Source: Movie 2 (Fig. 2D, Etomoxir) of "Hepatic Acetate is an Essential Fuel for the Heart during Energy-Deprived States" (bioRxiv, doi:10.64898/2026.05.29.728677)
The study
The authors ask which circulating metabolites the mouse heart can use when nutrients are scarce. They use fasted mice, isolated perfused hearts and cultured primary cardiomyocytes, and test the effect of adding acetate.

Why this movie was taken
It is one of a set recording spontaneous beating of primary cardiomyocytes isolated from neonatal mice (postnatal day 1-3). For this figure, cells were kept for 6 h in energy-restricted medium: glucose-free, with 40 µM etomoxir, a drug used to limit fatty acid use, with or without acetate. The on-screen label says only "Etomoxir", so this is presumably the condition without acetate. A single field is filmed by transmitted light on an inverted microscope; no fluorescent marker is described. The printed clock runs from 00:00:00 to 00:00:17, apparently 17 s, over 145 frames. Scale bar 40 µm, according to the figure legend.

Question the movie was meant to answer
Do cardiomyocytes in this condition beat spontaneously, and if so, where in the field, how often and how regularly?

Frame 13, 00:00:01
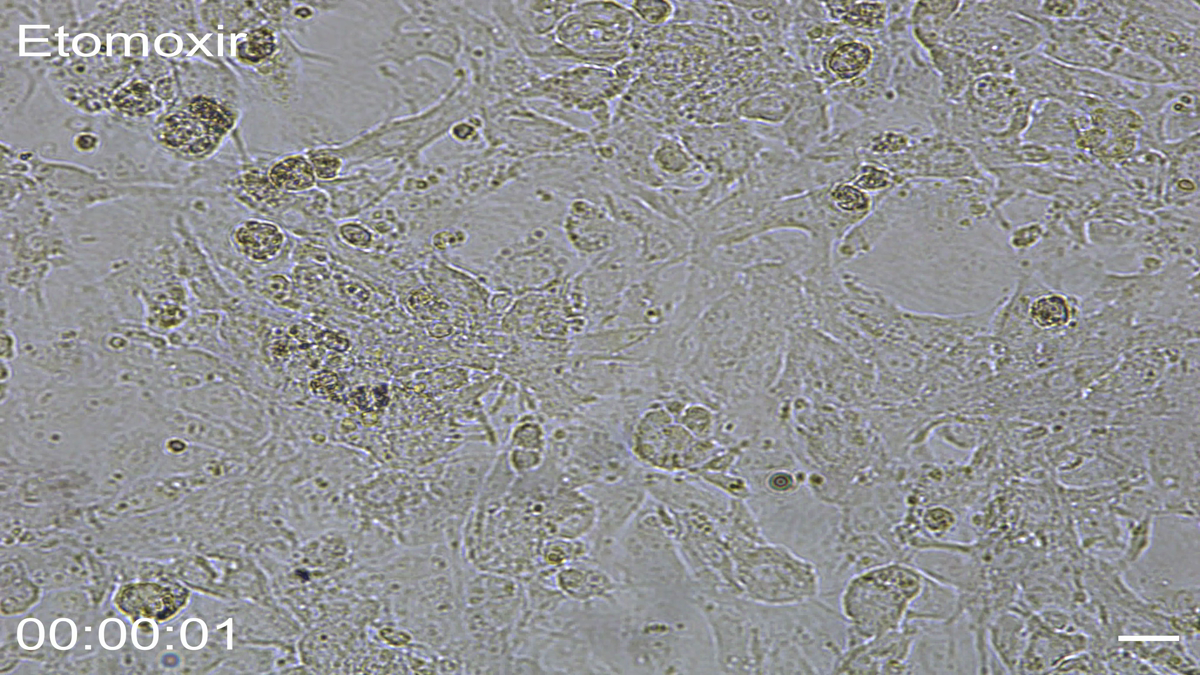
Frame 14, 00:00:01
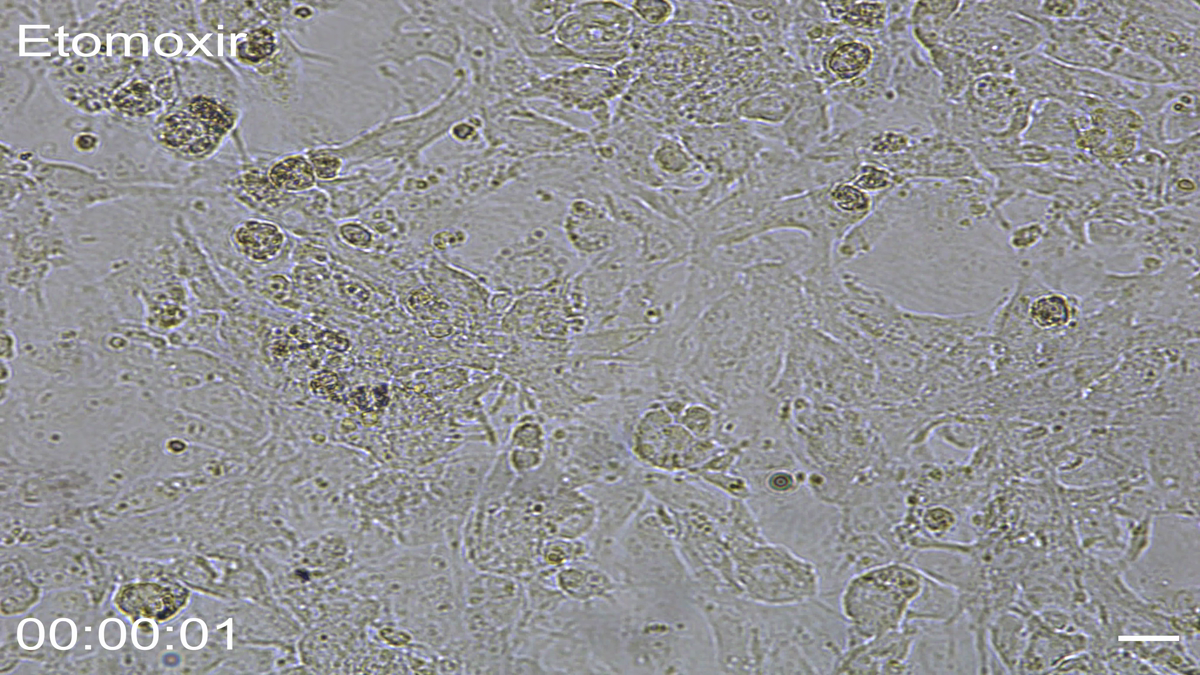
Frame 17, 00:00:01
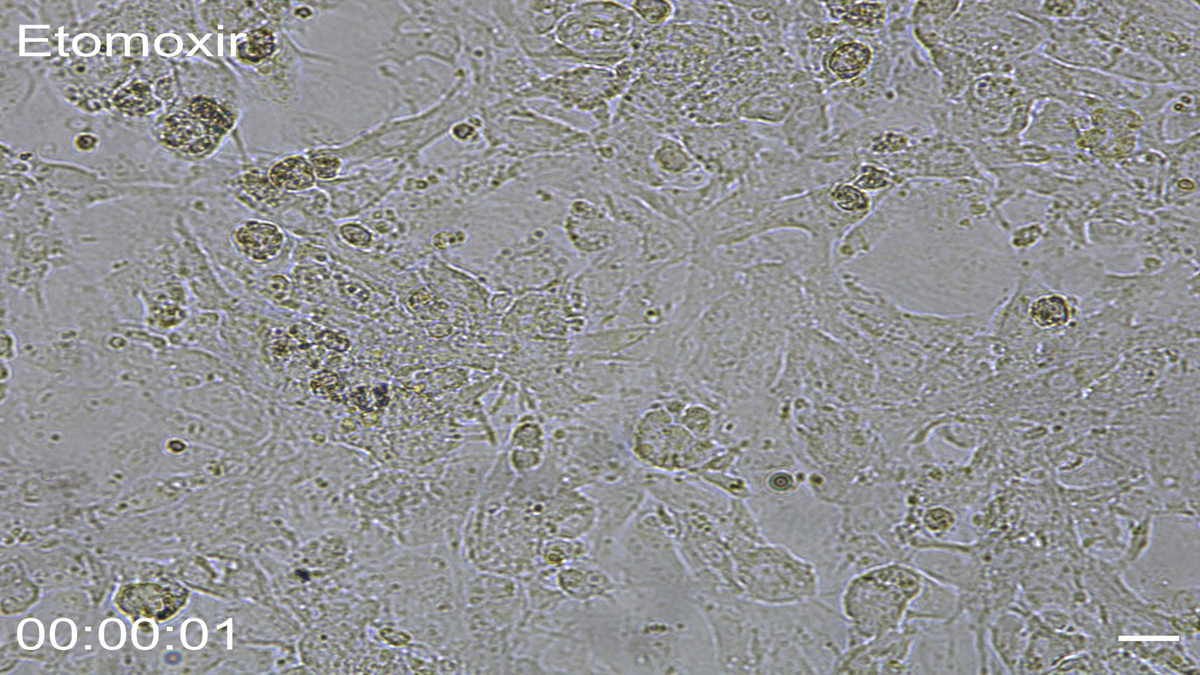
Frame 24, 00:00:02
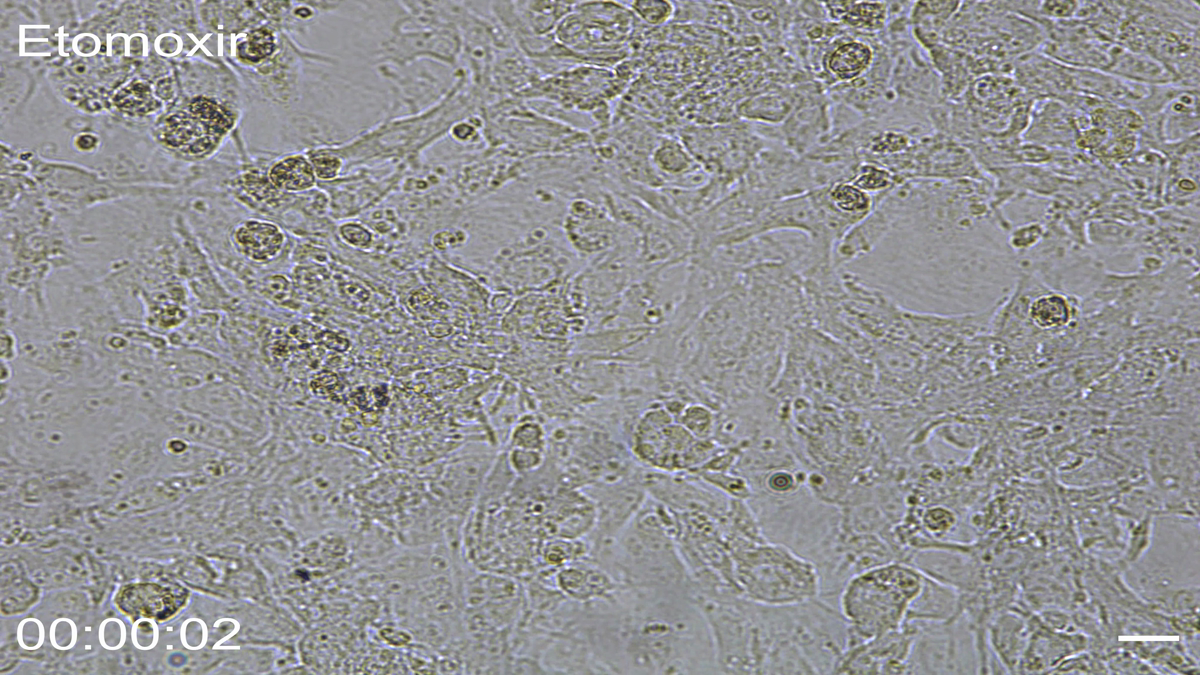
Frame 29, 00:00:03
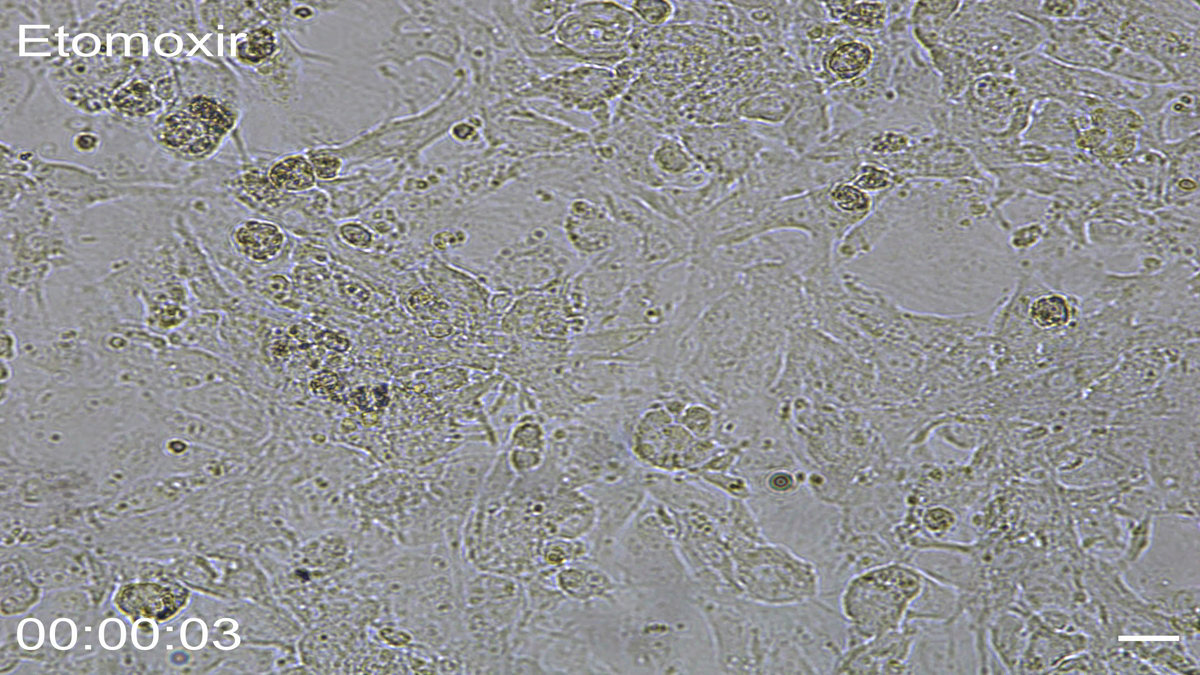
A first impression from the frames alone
Contraction crosses the granular patch in tenths of a second, far slower than normal electrical spread. Seen (full-rate notes; the sampled sheets are too sparse to show it): shortening begins on the side nearest the flat sheet at about 1.9 s and reaches the ringed cell, roughly 100 µm away, by about 2.4 s, after the first side has let go. Established knowledge: a normally conducted action potential covers this distance in milliseconds. Inference: a propagating calcium wave crossing cell borders, or poorly coupled cells firing in turn. The culture may not simply beat less. The surviving activity may be of a different kind, driven by local calcium release instead of conducted excitation.

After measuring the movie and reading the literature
Starved heart-cell patch contracts zone by zone
In one film of a fuel-starved culture, one small patch of heart cells still contracts, and its parts often shorten one after another, tenths of a second apart and in no fixed order; why they do so was not tested.

What could not be tested comes first: there is no voltage, calcium or coupling measurement, no second 6-h starved field, and the direct cell-edge check was made on one burst.

Deprived of glucose and treated with etomoxir, the culture has largely stopped moving, but one granular patch at the top still contracts in bursts. In the burst the first reader flagged, the lower part shortens at frames 17-19, and as it lets go the cell with ringed contents shortens at frames 20-21. That cell is unchanged at frame 19; then both its edges move inward, by 1.3 and 1.7 pixels in total against noise of 0.3, so it is shortening and not being dragged. The zones are about 90 um apart and the delay is about 0.36 s, far slower than normal conduction (established knowledge).

This recurs, but not as a fixed route. By strain onset, 5 of 10 lower-zone events pass to the ringed cell within 0.12-0.36 s and 5 do not; 4 of 14 ringed-cell events precede the lower zone. The junction between them stays quiet in 3 of the 5 handoffs and contracts in 2. So activity sometimes jumps and sometimes could sweep. Several ringed-cell events are near the noise floor. The lower-to-ringed link is stronger than shifted controls, three other links are not, and two neighbouring zones move almost together.

In the fed cultures most nearby zones move at zero lag: 81 of 88 pairs in glucose, 103 of 140 with acetate, 3 of 15 here. The contrast is suggestive only. The 15 pairs come from six zones and are weakly correlated, and beating in glucose is fast for the frame rate. None of the three 24-h starved movies reproduces the pattern; they have too few events to test.

I lean towards poorly coupled cells firing in turn (about 50%). Calcium waves are next (about 30%): contraction centres shift within the patch at roughly 100-200 um/s, but the published 118 um/s (PMC9842683) is too slow for the five handoffs. Chance coincidence of independent zones remains possible (about 15%). That starvation caused the poor coordination is untested.

The paper reports a lower beat rate and describes impedance traces as stable and rhythmic. Figures 2 and S5 and the passages read give no within-field timing. Nearest known work, PMC3338611, already describes uncoordinated activity in poorly connected or treated neonatal myocytes. What is left is one transmitted-light case under fuel restriction: a new case of a known kind, from one patch in one movie.

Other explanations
1. Calcium waves within cells, sometimes crossing borders (about 30%, alone or mixed with delayed firing). For: contraction centre shifts 20-25 um over about 2 frames in 3 bursts (f71-73, 107-109, 140-141; about 100-200 um/s); ringed-junction-lower sequence at f90-94 (about 170 um/s); junction active in 2 of 5 handoffs. Against: at the 118 um/s measured in PMC9842683 90 um takes about 0.75 s, but the 5 handoffs take 0.12-0.36 s; those waves did not enter neighbours; junction silent in 3 of 5. 2. Independent zones coinciding by chance (about 15%): 5 of 10 lower onsets not passed on; right-ringed and lower-right links fail the shift test; the shifts supporting lower-to-ringed are not independent. 3. Passive tugging or uneven stiffness (about 3%): excluded for f20-21, where both edges of the ringed cell move inward while the lower zone relaxes; not tested for the other bursts. 4. Codec, drift or shake (about 2%): slow field shift under 0.5 px, shake at f128, two of three control sites always below threshold and one crossing once at f65.

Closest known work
Nearest, opened: PMC3338611: neonatal rat monolayers show coordinated calcium oscillations, unconnected cells uncoupled ones, 2 uM 2-APB desynchronises a monolayer, and it cites Cx43 mutation desynchronising beating. Same: lost coordination with poor coupling. Left as new: a transmitted-light example with 0.12-0.36 s handoffs in one glucose-free plus etomoxir field; the link to starvation is not shown. Others opened: PMC9842683, asynchronous contractions from 118 um/s calcium waves in permeabilised rat hearts, waves confined to single cells. PMC3607587, oxygen-glucose deprivation cuts gap-junction conductance; harsher insult, no beating. PMC7758443, model of intra- and inter-cellular calcium waves. PMC7771078, 4-9 um/s calcium spread after laser killing. PMC4445302, neonatal mouse and iPS cardiomyocytes in hypoxia and nutrient deprivation; passages read do not report spread of beating. PMC8178324, beat-interval synchronisation of mouse primary clusters. Ten searches of titles and abstracts returned no zone-by-zone contraction under glucose-free plus etomoxir conditions.

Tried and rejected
Left granular mass: no beating. A single smooth front for every burst: rejected, order varies and junction is silent in 3 of 5 handoffs, though 2 of 5 are compatible with it. First synchrony test selected blocks by zero-lag coherence, so was biased; replaced by unselected nearby pairs. Even that comparison is limited: 7/88 glucose and 37/140 acetate pairs are off zero lag; the 15 pairs here come from 6 zones, 3 at zero lag, median zero-lag r 0.09, so many best lags may be noise; and fast beating in glucose (about 3.4 Hz at 8.25 frames/s) leaves only 2-3 frames per beat, so lags there can alias. The printed clock changes at identical frames in all movies, as if computed from frame number, so every speed depends on it. Acetate beats at about 2.1 Hz by spectrum, below the plotted mean; not pursued.

